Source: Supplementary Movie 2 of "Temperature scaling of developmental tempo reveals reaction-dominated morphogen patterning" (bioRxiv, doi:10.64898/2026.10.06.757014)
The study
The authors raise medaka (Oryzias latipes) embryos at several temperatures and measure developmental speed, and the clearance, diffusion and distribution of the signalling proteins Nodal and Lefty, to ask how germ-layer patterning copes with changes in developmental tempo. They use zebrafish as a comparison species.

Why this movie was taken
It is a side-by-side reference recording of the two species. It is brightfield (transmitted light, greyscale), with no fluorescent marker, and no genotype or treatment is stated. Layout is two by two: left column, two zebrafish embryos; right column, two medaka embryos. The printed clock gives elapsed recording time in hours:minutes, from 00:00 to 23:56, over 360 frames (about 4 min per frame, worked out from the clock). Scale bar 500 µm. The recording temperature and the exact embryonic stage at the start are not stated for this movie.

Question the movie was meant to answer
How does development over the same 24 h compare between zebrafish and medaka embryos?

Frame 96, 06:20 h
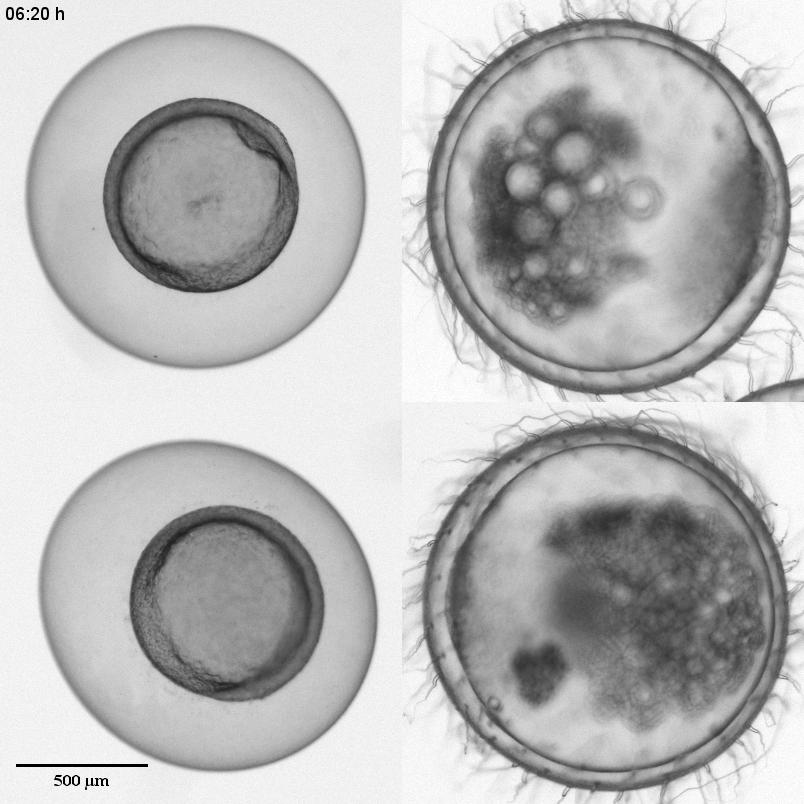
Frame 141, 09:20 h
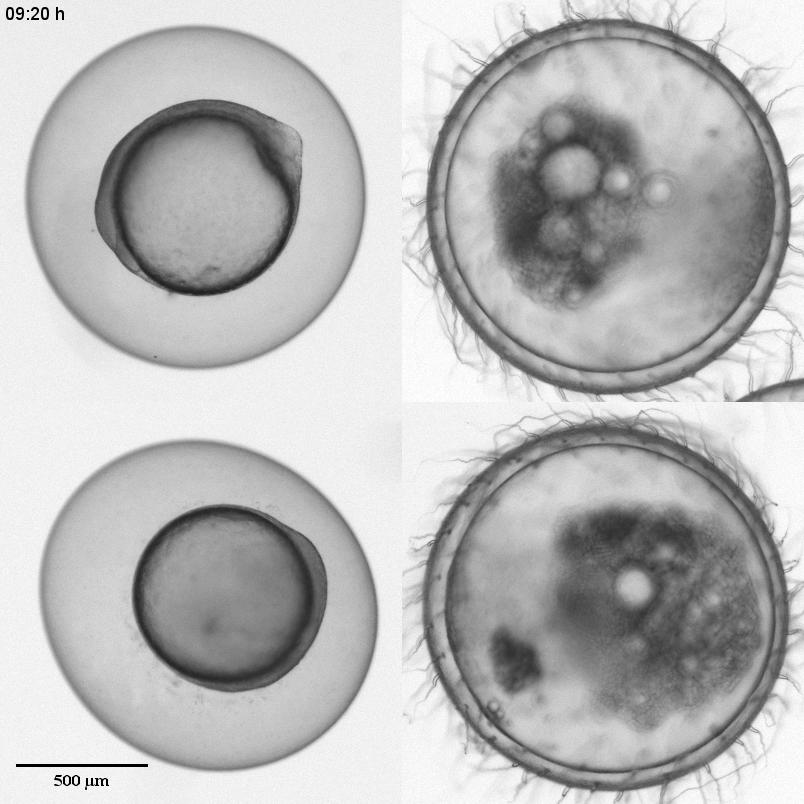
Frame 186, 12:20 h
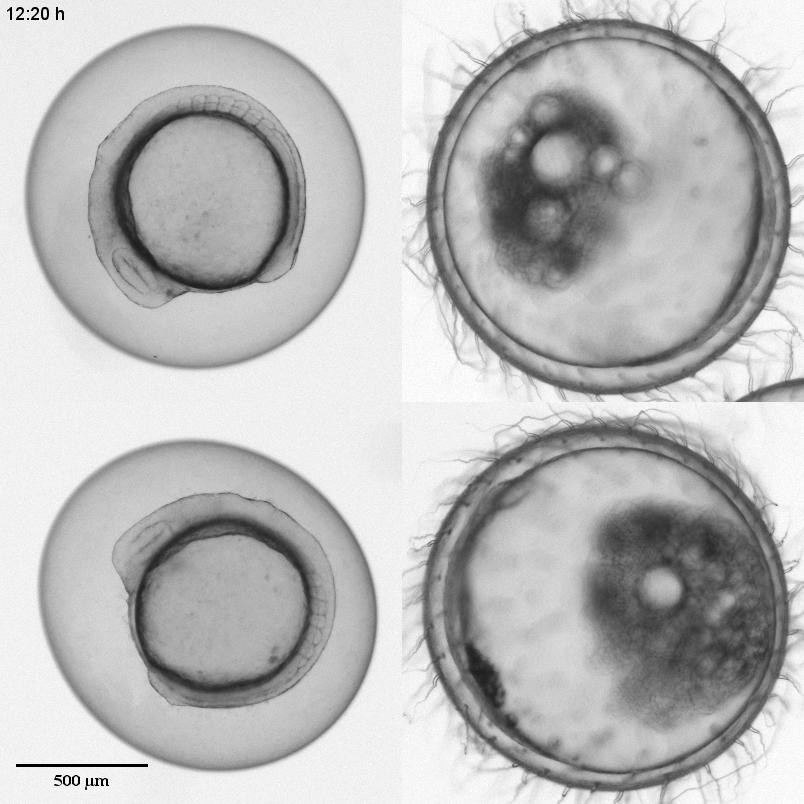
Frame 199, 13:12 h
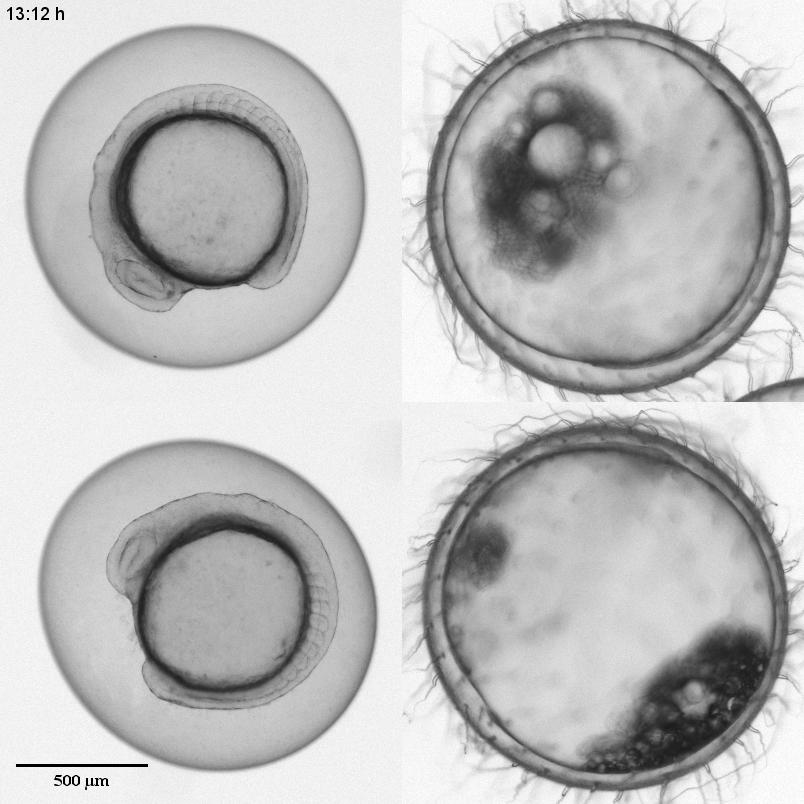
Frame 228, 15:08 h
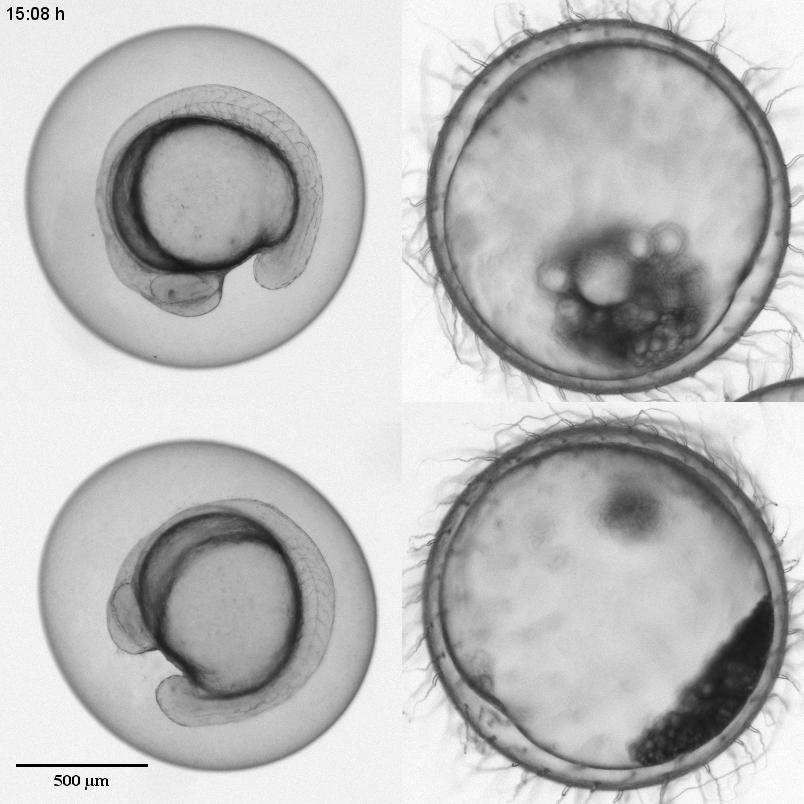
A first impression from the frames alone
The embryonic axis emerges on the side of the vegetal oil away from the oil clump that failed to join. Seen: one clump lags behind the rest from about 03:20. When the axis appears (20:12-22:28) it leaves one end of the oil mass, while the former clump, by then mainly one drop, sits near the other end. This arrangement holds through rotation to 23:56. Known: microtubules drive ooplasmic segregation in medaka, and vegetal microtubules help place dorsal determinants in fish. Inference: uneven oil transport could be an early visible trace of the asymmetry that sets the dorsal side. One egg in projection could show this by chance.

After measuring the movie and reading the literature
Stray oil clump does not predict embryo side
In one medaka egg the body axis appears away from the place where a stray oil clump joined the main oil cap, but in the only other egg that could be scored the clump joined on the embryo's side, so there is no evidence that stray oil marks where the embryo will form.

The proposed rule came out against the evidence: of two medaka eggs that could be scored, one shows the axis apart from the stray oil clump and one shows them together. The test that would settle cause (many eggs in three dimensions, with a dorsal marker and local microtubule disruption) cannot be run on these movies.

In medaka, oil droplets scattered through the egg's surface layer gather at the vegetal pole after fertilisation (established knowledge). The first reader noticed a late clump in one egg and an axis that later left the oil from its other end, and asked whether uneven oil transport foreshadows the dorsal side.

The arrangement is in the images, but its description needs correcting. Several strands lag at first; one clump stays apart and can be followed through the egg's tumbling. It does not fail to join. Its projected separation from the oil cap shrinks from 86 degrees at 16:24 to 59 degrees at frame 292, and the two merge by about frame 305. The axis becomes visible at about that time at one end of the cap, with the clump's drop at the other. Seen from the tail, axis and drop are only 62-71 degrees apart in projection. In three dimensions the meridians could differ by 72-79 or by 150-176 degrees, depending on depth. Sharpness hints that the drop lies on the focused side, but the axis could not be placed in depth by the same measure.

Supplementary Movie 3 is the decisive comparison. Its single medaka keeps a stray clump under the blastoderm, which joins the cap at about 15:44-17:36. The axis appears as a thickening of the same edge of the egg. The angle between them is about 16-23 degrees at frame 281. At later frames the median is 13-80 degrees, depending on assumed depth, with one worst-case bound of 98. This contradicts the rule, with the caveat of hand-read landmarks.

Supplementary Movie 1 has another egg with stray clumps but too little resolution. Supplementary Movie 4 begins after the oil has merged.

What is seen is that, in these two eggs, stray oil joins the cap late. What carries it is untested; the advancing margin or yolk cortex is an inference. Coincidence is the simplest account of its position.

The preprint uses these movies for developmental speed, and no passage or opened figure treats oil position. In zebrafish, vegetal determinants shift off-centre with vegetal microtubules (PMC4072529), so the idea had a sound motive. I found no paper linking a lagging oil clump to the axis, and nothing here gives reason to propose one.

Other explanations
(1) Lagging oil marks the side away from the dorsal axis (about 4% as any bias, essentially excluded as a strict rule). For: one egg, probably opposite if the focus hint holds. Against: Movie 3.
(2) The opposition in the main movie is largely projection (about 25% for that egg; compatible with coincidence). For: same-hemisphere azimuth is only 72-79 deg. Against: drop looks sharp, axis blurred, but the axis blur could not be measured fairly.
(3) Axis or tail growth pushes drops away once formed (about 10%). For: a drop moves further off the cap at frames 340-360. Against: the drop already lay at the other end when the axis was first visible; in Movie 3 small drops stay at the axis-facing end. The force itself is untested.
(4) Mistaken identity of the late drop. Unlikely: followed in sampled frames 296-318 and at the same end to 347.

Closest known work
Nearest opened: PMC4072529 (passages). In zebrafish, vegetal grip2a and wnt8a mRNA and Sybu protein shift off-centre after egg activation, and hecate mutants have misaligned vegetal microtubules. Same: early vegetal asymmetry linked to dorsal. Different: zebrafish, molecules rather than oil, minutes rather than hours. Nothing is left as new here, because the proposed oil-axis link fails in the second egg.
PMC3896364 (opened by word search only): medaka wnt8a divergence; no oil link returned.
PMC3345025 (not opened): zebrafish cortical microtubules and DV axis.
PMC7070833, PMC4730184, PMC6273203 (not opened): chemistry of medaka oil droplets.
PMC10959951 (not opened): attachment of the oil drop in hake.
Vegetal gathering of medaka oil droplets is established knowledge. No paper relating a lagging clump to the axis was found in 8 searches.

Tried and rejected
- Segmentation with a misplaced yolk centre, redone with a corrected centre.
- Edge score as a depth test of the axis: inconclusive, as its values overlap both clump groups.
- Movie 1, 28 C right-hand egg: stray clumps cannot be followed to the axis.
- Movie 4, opened as a possible replicate with an axis reporter: oil is already merged into large drops in nearly all eggs, so no lagging clump to score.
- Movie 3 face-on view, frames 405-431: small drops near the tail, clump identity uncertain; not used.
- Upper medaka: strays join by about frame 124 and the axis is faint near the oil.

